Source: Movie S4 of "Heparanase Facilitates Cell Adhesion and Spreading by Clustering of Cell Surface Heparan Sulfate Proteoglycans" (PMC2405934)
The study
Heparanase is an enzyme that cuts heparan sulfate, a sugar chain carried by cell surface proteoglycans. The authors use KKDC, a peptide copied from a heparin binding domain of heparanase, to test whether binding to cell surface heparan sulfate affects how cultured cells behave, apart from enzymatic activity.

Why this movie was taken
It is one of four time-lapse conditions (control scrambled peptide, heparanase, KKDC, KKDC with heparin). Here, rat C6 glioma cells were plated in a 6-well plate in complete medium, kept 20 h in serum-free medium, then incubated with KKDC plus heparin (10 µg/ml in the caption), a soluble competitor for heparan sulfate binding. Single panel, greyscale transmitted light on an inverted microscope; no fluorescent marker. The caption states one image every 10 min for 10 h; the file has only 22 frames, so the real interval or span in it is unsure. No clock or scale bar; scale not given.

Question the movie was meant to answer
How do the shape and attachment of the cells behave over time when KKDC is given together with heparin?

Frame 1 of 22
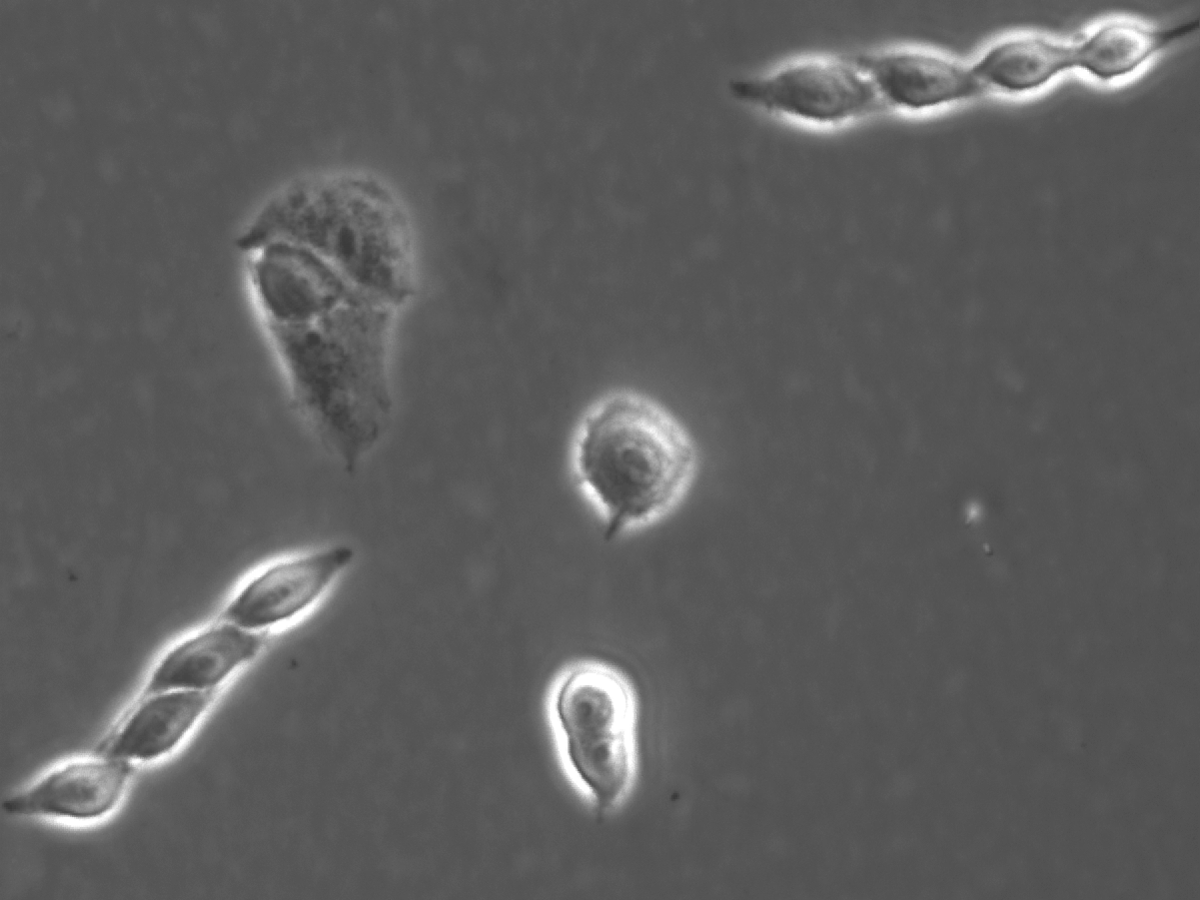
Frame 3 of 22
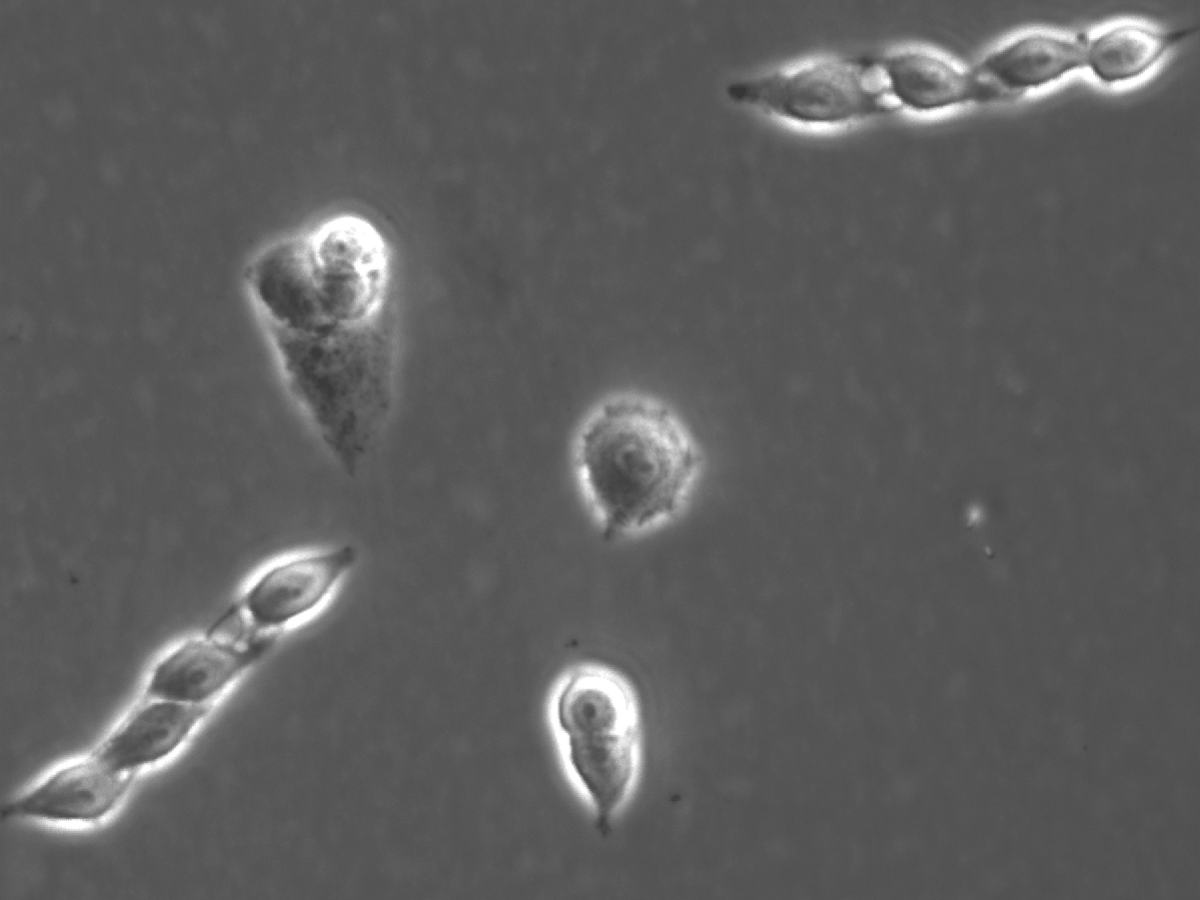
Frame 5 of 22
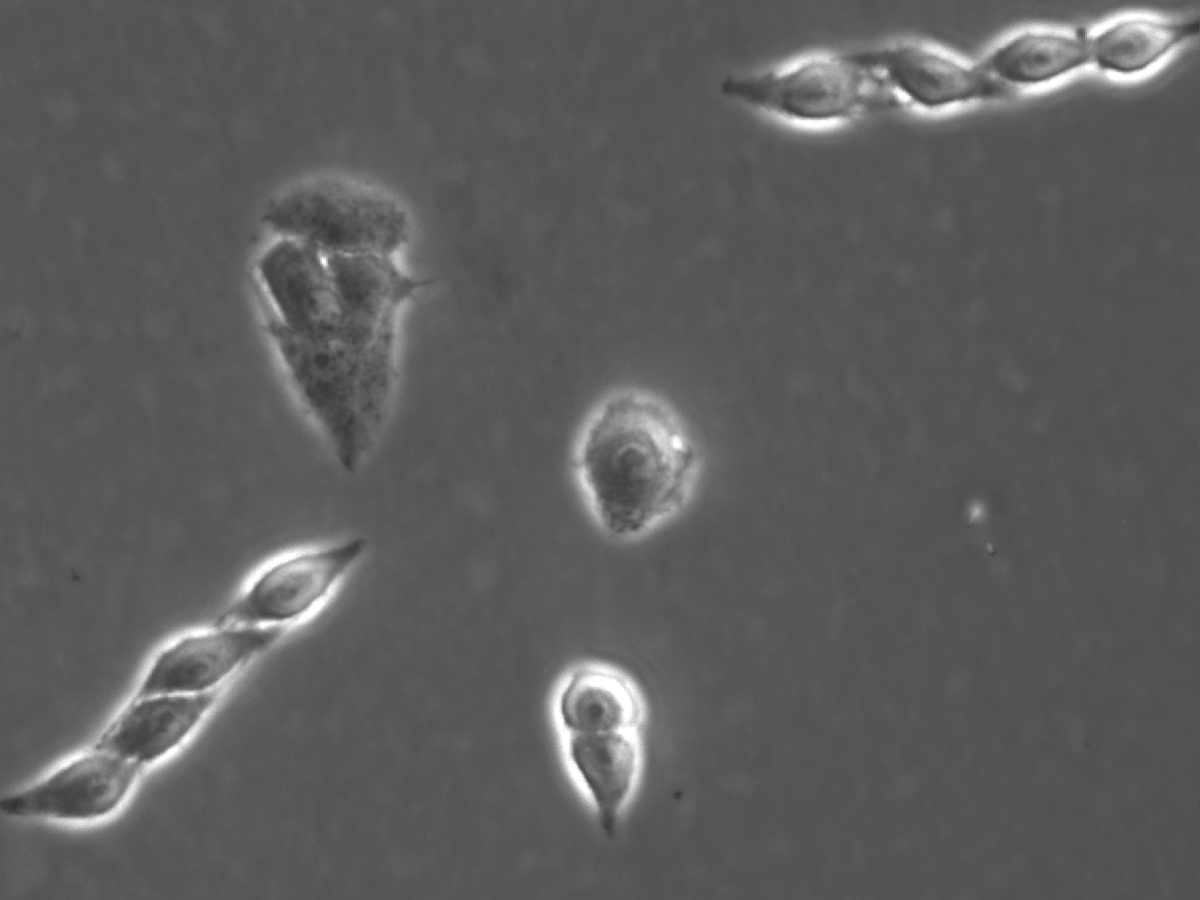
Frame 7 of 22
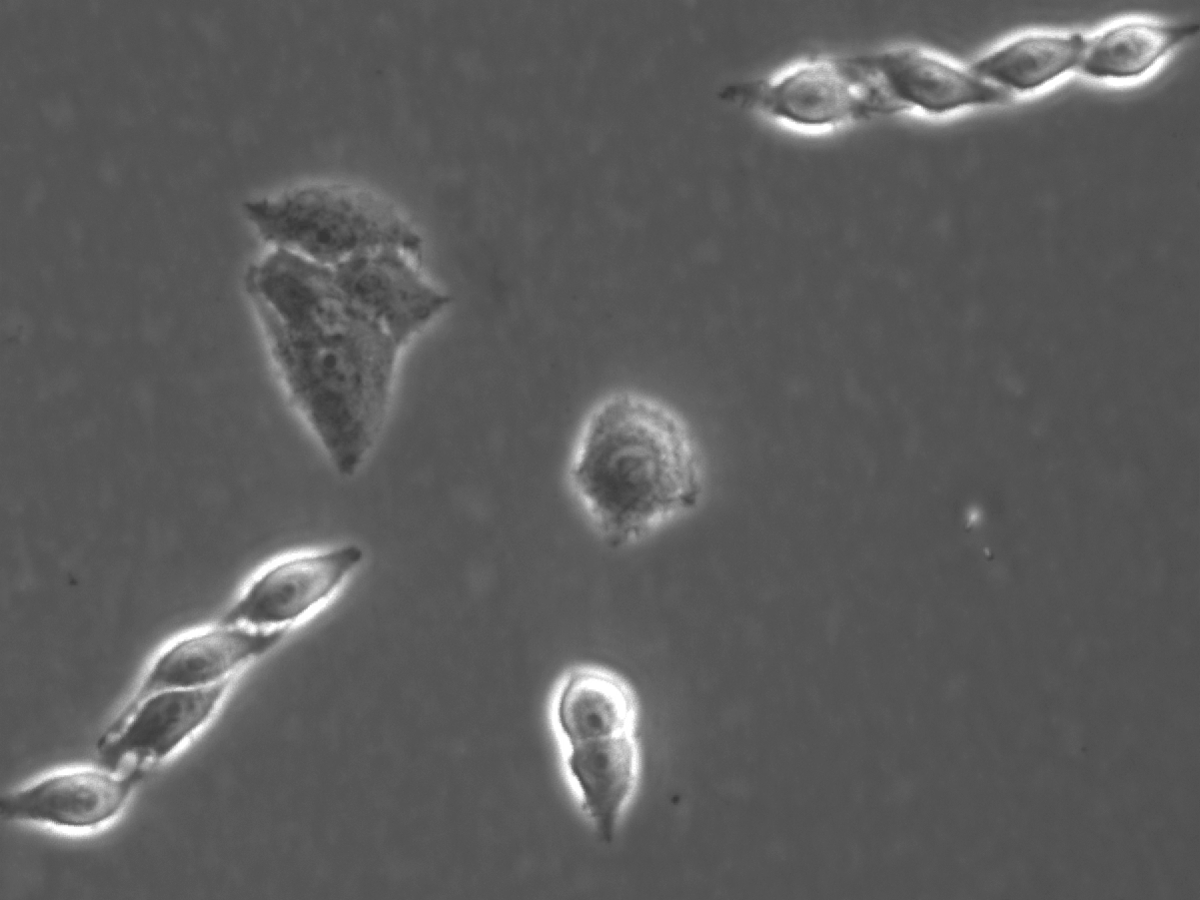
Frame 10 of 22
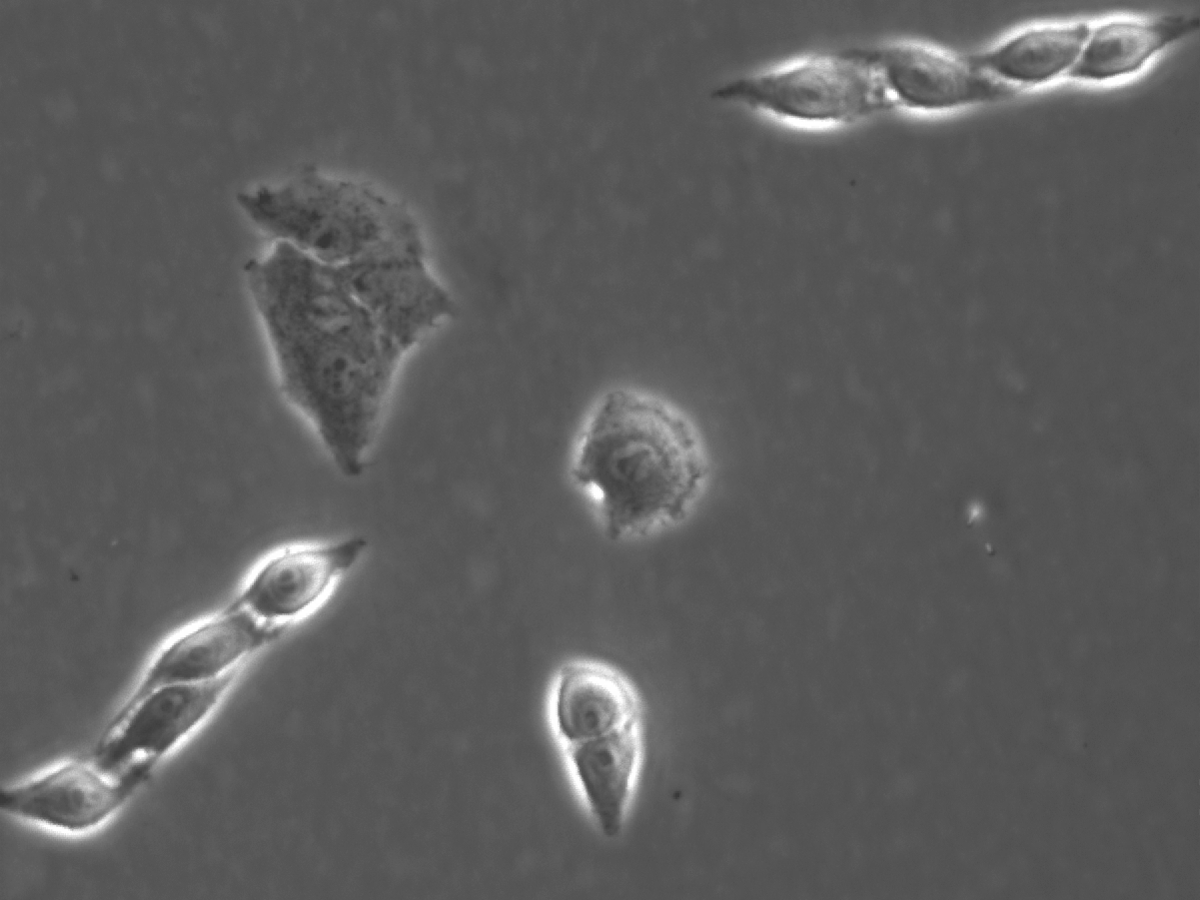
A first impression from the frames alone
The same frames appear to stand for two different treatments. My earlier notes record that all 22 frames match the deposited scrambled-peptide control. That cannot be shown from this file alone. If correct, a quiet field here cannot support the claim that heparin blocks KKDC, because one recording cannot be both conditions. An upload mistake is a sufficient explanation.

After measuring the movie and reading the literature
Control and heparin movies are the same recording
The movie offered as proof that heparin stops the KKDC peptide from making cells spread is, pixel for pixel, the same recording as the movie offered for the inactive control peptide, so it cannot count as separate evidence for the heparin effect.

The biological question is whether soluble heparin stops the KKDC peptide from making starved C6 glioma cells spread. The authors say the effect was 'completely inhibited by heparin', citing Movie S4. For that to be evidence, S4 must show cells given KKDC and heparin, and S1 different cells given scrambled peptide. What I could not test comes first: no original file hashes or acquisition records are available, so the cause of what follows is inferred.

The two movies show the same cells. In 22 of 22 frames no pixel differs. The chain of cells at upper right, the lone flattening cell, and the island that divides early and rounds again at the end are common to both. The comparison can fail: a one-frame offset changes 77% of values, a one-pixel shift 68%, one re-compression 51%, and empty background flickers by about one grey level. S2 (heparanase) and S3 (KKDC) are unrelated fields, correlating with S4 at no more than 0.12. The article lists 6.15 MB for both S1 and S4, and other sizes for S2 and S3, which makes a retrieval error here unlikely.

The first reader's observation and inference are both supported. The likely cause is a file placed under two captions. An unaltered repeat is the class of duplication judged most compatible with honest error, and another journal has corrected the same slip between two supplementary videos. Intent cannot be read from pixels, nor which caption is true.

The consequence is limited. The field is not wholly quiet: cell area rises 14-24%, against 57-79% in S2 and S3, and the lone cell grows 19%. This is one field of one condition. Either the control or the heparin movie, or both, is missing. The heparin conclusion is not overturned. Fig 3A has different stills for the two conditions, at 50 ug/ml rather than the movie's stated 10. At 10 ug/ml heparin cuts KKDC binding to CHO cells, and in U87 the Rac1 band falls, although heparin seems to raise it with scrambled peptide. None of these is C6 spreading over time. A later paper found U87 adhesion to heparanase-coated dishes insensitive to heparin; the setting differs, but a true recording is worth having.

I found no notice of the duplication, within an openly licensed index only. This is a record-keeping artefact, not biology. The next step is to ask the authors for the original files of both wells.

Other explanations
(a) Two separate recordings that look alike: excluded; frame-to-frame noise of about 1 grey level rules out zero difference over 22 frames. (b) This tool or archive serving S1 as S4: about 4%; against it, the captions give 6.15 MB for both; not fully excluded without original file hashes. (c) One field legitimately representing both conditions: not compatible with the text, which uses S1 for control peptide and S4 for KKDC with heparin. (d) Deliberate reuse because a heparin movie was missing: a sub-case of the duplication, not excluded and not testable from pixels; nothing here favours it over a mistake. (e) Neither caption right (a third condition): a sub-case, not excluded, perhaps 5%.

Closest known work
Nearest: PMC9341042 (opened), a correction stating that supplementary video 9 was duplicated by mistake as video 10, covering an infected and a control condition. Same: one video standing for two conditions. Differs: another paper, already corrected. PMC4941872 (opened): 20,621 papers screened, 3.8% with inappropriate duplications, 29.4% of those papers simple duplications. Same kind, but photographic panels, not movies. PMC7879983 (opened): cites the source paper for KKDC spreading and does not mention the duplication in the passages read. It reports that U87 glioma adhesion to heparanase-coated dishes was not affected by 50 ug/ml heparin; cell line, coating and ligand differ, so it does not contradict the C6/KKDC claim but shows heparin sensitivity should not be assumed. What is left as new is only this instance: S1 = S4 in this paper. Searches found no correction of it; notices outside this index cannot be excluded.

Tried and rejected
Which caption is right: no match of the movie field to a Fig 3A still by eye; debris counts suggestive only, and low in S2 too. Frozen or repeated frames within the file: rejected, 22 distinct frames. Re-encoding, one-frame offset, one-pixel shift as sensitivity tests: all detected. Cell area as a rescue of the heparin claim: S1/S4 spreads less than S2 and S3 at all four thresholds, but one shared field cannot separate control from heparin block, and cell number, crowding and starting shape differ between fields. Against the reading of a quiet field: area still rises 14-24% and the lone cell 19%.

